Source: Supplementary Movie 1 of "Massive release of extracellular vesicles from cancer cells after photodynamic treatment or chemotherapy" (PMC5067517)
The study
The authors treat cultured human prostate cancer cells (PC-3 line) and tumour-bearing mice with either photodynamic therapy (the photosensitizer Foscan, m-THPC, activated by light) or the chemotherapy drug doxorubicin, and examine how these treatments affect extracellular vesicles, the small membrane-bound particles that cells can release.

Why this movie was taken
It is a time-lapse of living PC-3 cells loaded with 2 µM Foscan, filmed around the light exposure. According to the methods, cells take up the drug for 2 hours, are rinsed, kept overnight, then lit for 5 s at 470 nm under the microscope. The movie is a single field: bright-field images labelled "Before exposure", then fluorescence images during light exposure, in which the signal is Foscan's own emission (no other dye is mentioned), then bright-field images labelled "After exposure". Playback is accelerated 50 times; the frame interval is not stated and the frames shown carry no clock or scale bar.

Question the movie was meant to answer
Does anything change in the cells or in the surrounding medium after light exposure, and if so, how soon and where?

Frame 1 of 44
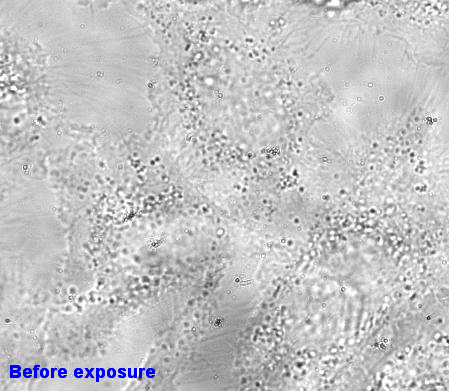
These PC-3 prostate cancer cells are alive, adherent and loaded with Foscan, but they have not yet been lit, so this is the baseline. They lie flat and spread, each with a smoother central region, probably the nucleus, ringed by dense granules. Without a label the granules show only by refraction; they are likely a mix of lysosomes, endosomes, lipid droplets and mitochondria, the organelles that crowd around the nucleus in cultured cells. Toward the edges the cytoplasm thins into smooth, finely striated sheets, suggesting actin bundles or membrane folds in well-anchored lamellae.

Foscan is hydrophobic, and in other work it partitions into internal membranes, notably the ER and Golgi. In the dark it is nearly inert. Light excites it, and it passes energy to oxygen, making singlet oxygen that travels only a fraction of a micrometre before oxidising nearby lipids and proteins. The damage should therefore begin in the membranes that hold the drug, and the experiment asks whether the cells respond by shedding vesicles.

At this point no cell is rounded or obviously blebbing. A few small ringed particles and clumps already lie scattered over cells and thin areas, possibly debris, so only new particles arising from cells would point to release.

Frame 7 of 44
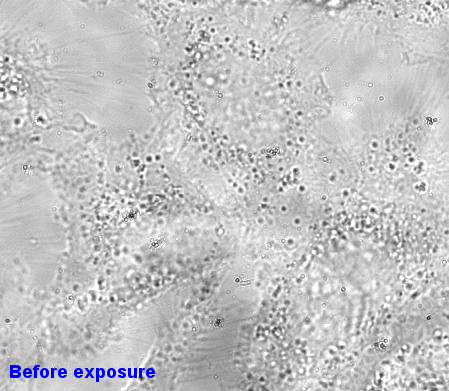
The unlit cells are alive and busy, moving organelles and reshaping their margins while staying firmly attached. Around each presumed nucleus the granules rearrange from frame to frame while the perinuclear ring as a whole stays put, as expected if motors carry organelles back and forth along microtubules on top of passive jostling. A curled fold rises at the thin margin of the left-hand cell about halfway through the interval and is still there at its end, and the upper cell sharpens a ridge along its right edge. Both are probably actin-driven ruffles, which are normal in spread cancer cells. Some granules now look more sharply ringed, but a slight focus shift could explain that better than swelling.

Many of the small ringed specks and clumps hold exactly the same positions while organelles move around them, so they are probably dirt on the glass or optics. A few other objects do move: a small bright particle drifts over the left-hand thin area, and pale out-of-focus discs pass over the upper-right one. The medium therefore already carries some floating particles, which sets the baseline for any later release. No cell rounds up, blebs or visibly sheds particles, so loaded Foscan causes no obvious acute damage before illumination.

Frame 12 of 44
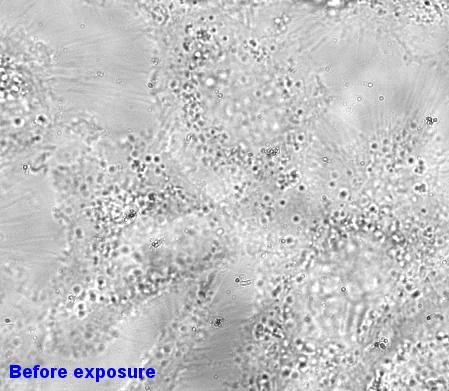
The cells are still in their pre-light steady state, continually building and dismantling surface folds while their bodies stay spread and anchored. The curled fold that the left-hand cell raised earlier breaks up into a low, ragged texture, while a short fold becomes clearer farther down the same cell's margin. The upper cell's right-hand ridge also fades. This short life fits a ruffle: branched actin probably pushes the membrane up, then disassembles and lets it settle.

Organelles keep shuffling within the perinuclear rings without a net move inward or outward. In the lower-right cell, parallel ridges over the presumed nucleus persist, perhaps nuclear-envelope wrinkles or overlying actin bundles.

A few particles still float past, including a small dark one that crosses the left-hand thin area over several frames and pale discs over the upper-right one, but none is seen leaving a cell. No cell visibly blebs or retracts as a whole. Ruffling, granule traffic and an occasional drifting particle therefore belong to the baseline and cannot by themselves count as a light response later.

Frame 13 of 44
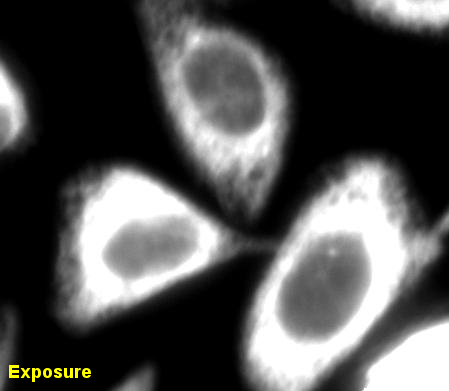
Light now excites the Foscan, so its own emission shows where the drug sits, and singlet oxygen is presumably forming in the same places. The cells hold most of the drug in cytoplasm around the nucleus. In the upper cell it has a mottled, net-like texture, as expected for ER and other internal membranes; in MCF-7 cells Foscan colocalised with ER and Golgi markers (PMC2376781). The other central cells are too saturated to identify organelles, and the visible part of the lower-right corner cell is almost uniformly saturated. The smooth central ovals are much dimmer, supporting their identity as nuclei. Their grey haze may be drug above and below rather than inside, and the small spot in the lower-right nucleus could be an infolding of its envelope.

The striated margins emit little, probably because they are thin and membrane-poor, so the narrower outlines do not show retraction. The upper cell is dimmer than its neighbours, suggesting uneven uptake or thickness and perhaps an unequal photochemical dose. No particles show in the medium, but the background is clipped to black, so faint drug-bearing vesicles could be hidden. This first lit frame maps likely damage sites, not damage itself.

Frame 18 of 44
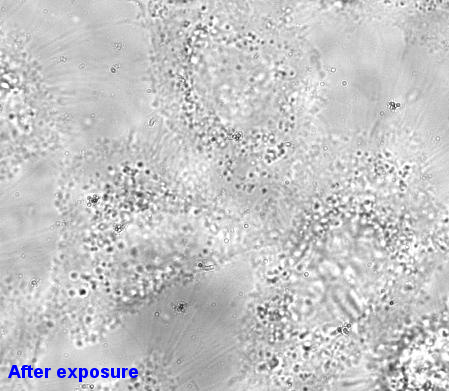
The first image after light shows that the response is already under way in one cell. The lower-right corner cell, flat and finely granular before light, is now thick and strongly refractile behind a ragged dark rim, as expected when a cell rounds up and its contractile cortex pulls the cytoplasm into a taller body. Its visible part was saturated with Foscan emission, so a large photochemical dose is plausible, but neighbours with saturated cytoplasm have not rounded. The central cells remain spread, with striated lamellae reaching well beyond the areas where Foscan shone, which supports reading the narrower fluorescent outlines as drug distribution.

The granules lie in a wholly different pattern from the last unlit frame, far more changed than across the whole unlit series. Some unseen time has probably passed, so the onset cannot be timed. Dark, rounded granules stand out in the left-hand cell, though focus could explain them as well as swelling. The ridges over the lower-right nucleus now run diagonally, turned by roughly 45 degrees, so the nucleus or the membrane over it has been reshaped or shifted. Oxidised membrane lipids and proteins are the likely trigger, but they are invisible here.

A bright out-of-focus spot and pale discs lie over the left-hand thin areas, outside the pattern of fixed specks. They may float in the medium, but one frame cannot show where they came from.

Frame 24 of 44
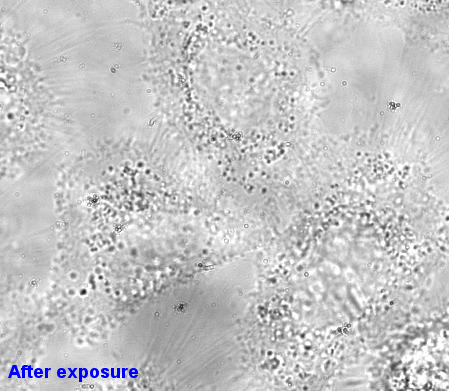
The lit cells now behave in two ways. The central cells stay flat but their organelles have nearly stopped: in every step since the first image after light, granules change position much less than in any step before it, including the dark one in the left-hand cell and the group below the upper cell's nucleus. Granules in the left-edge cell keep shifting, even more than before light. A shorter frame interval would have quietened every cell, so the central slowing is probably real. Photodamage to mitochondria, ER or cytoskeleton could starve or stall motors and also actin assembly; no new curled ruffle is obvious at the left-hand cell's margin.

The lower-right corner cell remains thick and refractile, and its rim changes between frames without a clearly rounded bleb. Faint pale, rounded outlines appear in the left-edge cell and could be swelling vacuoles or shallow blebs, though focus could reveal similar contours.

The medium is busier. Blurred discs and bright spots pass over the thin areas in every frame, most of them beside the left-hand cell, clearly more often than before light. Their changing positions and focus fit particles floating above the cells. Released vesicles are the likely source, but similar particles were already present in small numbers and none is seen leaving a cell.

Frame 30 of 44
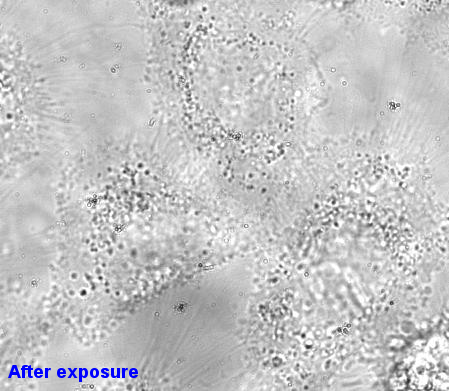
The lit cells at the field's edges are losing shape further while the central ones hold theirs. The lower-right corner cell, thick since the first image after light, now pushes out smooth, rounded bulges; by the end one granule-free disc and a brighter lobe stand clear of its dark rim. They look like blebs, which form when cytoplasmic pressure lifts membrane off a weakened or contracting actin cortex. Photo-oxidation, calcium entry or energy loss could each trigger that.

The left-edge cell's granular body pulls back, exposing fine radial strands at its margin. Some may be retraction fibres still holding the substrate, but similar striations crossed this area before light. Its pale outlines have faded, weakening the idea of swelling vacuoles. The central cells remain broadly flat with little granule rearrangement, yet the upper cell shapes a smooth curved fold along its right margin, so membrane or actin remodelling has not stopped everywhere. Over the lower-right nucleus, short bright folds lengthen and begin to join into an arc.

The medium is at its busiest so far. Discs and bright spots cross the thin areas, and one refractile disc drifts over the left-hand cell for the last few frames. It changes position above granules that stay put, so it is floating free, but it drifts into focus without a visible parent.

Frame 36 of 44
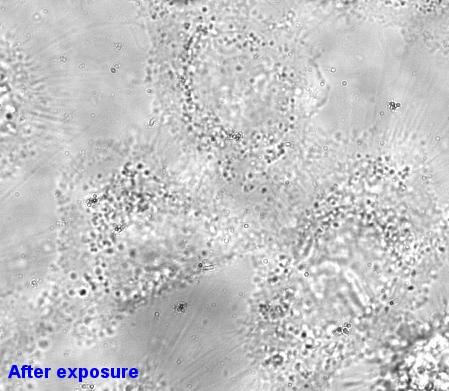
The corner cell keeps blebbing, with individual blebs rising and falling. Its clearest round bulge stays distinct at first, fades into the rim late in the interval and begins to return at the same place by the end. Others swell farther along the margin. A bleb that sinks and reappears fits retraction by rebuilt cortical actin followed by renewed detachment; in other cells such retraction takes a minute or two (PMC4632591). Movement out of focus could also make it fade, and no bulge is seen pinching off.

The left-edge cell makes no clear further retreat. Its radial striations remain, and contractile actomyosin may be pulling against old adhesions, but its body grows neither smaller nor brighter. The central cells keep their granule rings with only local shifts. The upper cell's curved fold becomes smoother and more continuous. Over the lower-right nucleus the folds now form one long arc, so the envelope may be wrinkling, although a fold in the membrane above it would look similar.

The refractile disc over the left-hand cell drifts on for several frames before it is lost. New rounded outlines lie near that cell's lower margin, while the blurred disc over the thin area farther up has gone. Floating particles become fewer over the thin areas late in the interval, and none can be followed back to a parent cell.

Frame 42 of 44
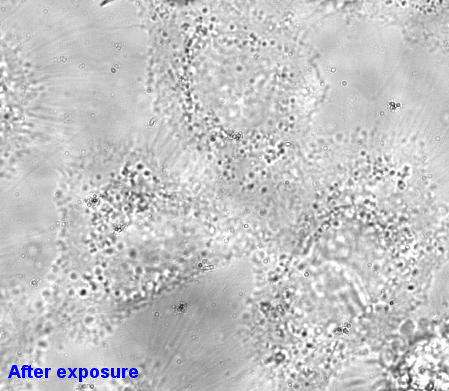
The corner cell moves into a phase of larger, clearer blebs. The biggest, beside the central lower-right cell, starts as a faint patch, then rounds up over several frames and persists, while ringed bulges open next to it along the margin. Its interior looks free of granules, as expected when cytosol lifts membrane off the actin cortex but organelles stay behind. A bleb had already risen and faded at this place, so the membrane there may be weakly anchored. Healthy cells usually rebuild cortex under a bleb and pull it back; photodamage may slow that repair, but the unknown frame interval prevents a rate comparison.

The left-edge cell keeps its radial strands, and its body gains no clear further compaction, though its granules still shift. The central cells remain spread with almost fixed granules. The arc over the lower-right nucleus keeps its contrast and stays long while nearby granules look unchanged, which makes a real fold more likely than a passing focus shift; envelope and overlying membrane cannot be told apart.

Blurred rings drift over the left-hand thin area, some in close pairs, and one can be followed for several frames while the fixed specks stay put. These are free particles above the cells, probably vesicles or cell fragments. They show no traceable parent, and the corner cell's bulges still adjoin its body, so blebbing is well supported but release remains inferred.

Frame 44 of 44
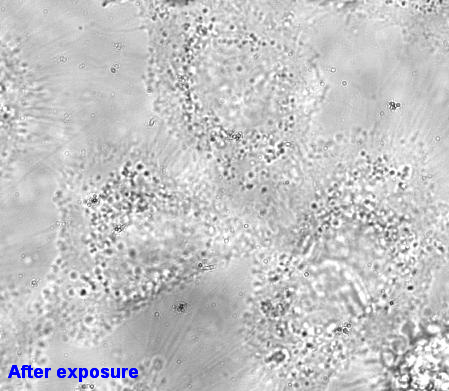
The corner cell is still actively remodelling its blebs as the movie ends. The large granule-free bulge beside the central lower-right cell narrows and loses its round outline in the last frame, while rounded neighbours become clearer along the same margin and a bright lobe swells beside it. Partial retraction by rebuilt cortical actin, cytosol shifting between blebs, or tilting out of focus could explain this; it weakens the idea that the bleb lasted because repair had failed.

Over the left-hand thin area, the blurred rings give way to a small bright spot in a slightly different position, while the fixed specks stay put. It moves a little more in the last frame, so it is probably the same vesicle or fragment drifting through focus. A ring also appears near the cell at the bottom edge, with no visible parent.

The central cells remain spread with nearly fixed granules, and the left-edge cell's strands hold. The response to light is thus uneven rather than simply delayed: one cell was already rounded in the first image after light, central organelle traffic was slow from then on, and clear blebs came later. Floating particles are more common than before light, which makes vesicle release plausible, but no detachment is seen.

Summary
Foscan concentrates in cells' internal membranes; when lit it passes energy to oxygen, and the resulting singlet oxygen should oxidise nearby lipids and proteins. Before light (frames 1-12), the PC-3 cells moved organelles, raised short-lived ruffles and stayed spread, with a few particles floating past. Under light (frames 13-17, one repeated image), Foscan emission came mainly from perinuclear cytoplasm, mottled like ER in the dimmer upper cell, while nuclei were much dimmer. By frame 18, the first image after light, the lower-right corner cell was already thick and refractile, and from then on granules in the central cells hardly rearranged. The left-edge cell's granules stayed mobile; its body drew in modestly, mainly between frames 25 and 31, along striations that partly resemble ones present before light. The corner cell showed clear round blebs from about frame 29. They faded near frames 34-35, returned larger by frames 40-42 and were still changing at frame 44. The central cells stayed spread throughout. Without a known frame interval, these stages cannot be given in minutes.

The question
Yes, both cells and medium change, from the first images after light. In the cells, rounding of the corner cell and slowing of central granule traffic are present at frames 18-19, with clear blebs later at the corner cell's margin. In the medium, moving discs, rings and spots over the same thin areas rise from about three per frame before light to about twelve in frames 18-31, then about seven; most lie beside the left-hand cell. One disc drifts over stationary granules for about seven frames, so it floats free. None is seen detaching, and a few were present before light. The original specks are not vesicles: they keep one fixed pattern that shifts together relative to the cells across the exposure break, so they probably belong to the optics. Companion movies support release: particles carrying a membrane dye surround cells an hour after treatment, and medium from unlit, starved cells shows far fewer particles than medium from lit ones. The unseen time between frames 12 and 18, and the lack of an unlit control of this field, leave exact onset and cause uncertain.

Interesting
Granule traffic drops at once in the central cells but not in the left-edge cell, so a shorter frame interval is an unlikely explanation. Transport may fail before shape does, through ATP loss or microtubule damage. I am fairly sure of the slowing, not its cause. Track labelled lysosomes at fixed intervals, alongside ATP and tubulin reporters and unlit controls.

The upper cell, dimmer in Foscan than its central neighbours, builds a smooth curved fold at its right margin from about frames 24-30, and it lasts to frame 44. Actin or membrane remodelling may survive a lower photochemical dose; a shallow bleb is possible. Confidence is low to moderate. Image LifeAct with a membrane dye and compare with each cell's Foscan signal.

The ridges over the lower-right nucleus turn by about 45 degrees across the exposure break, and short folds then join into a long arc that remains at frame 44. The envelope may be wrinkling, but overlying membrane could look the same. Confidence is low. Image labelled lamin in z-stacks.

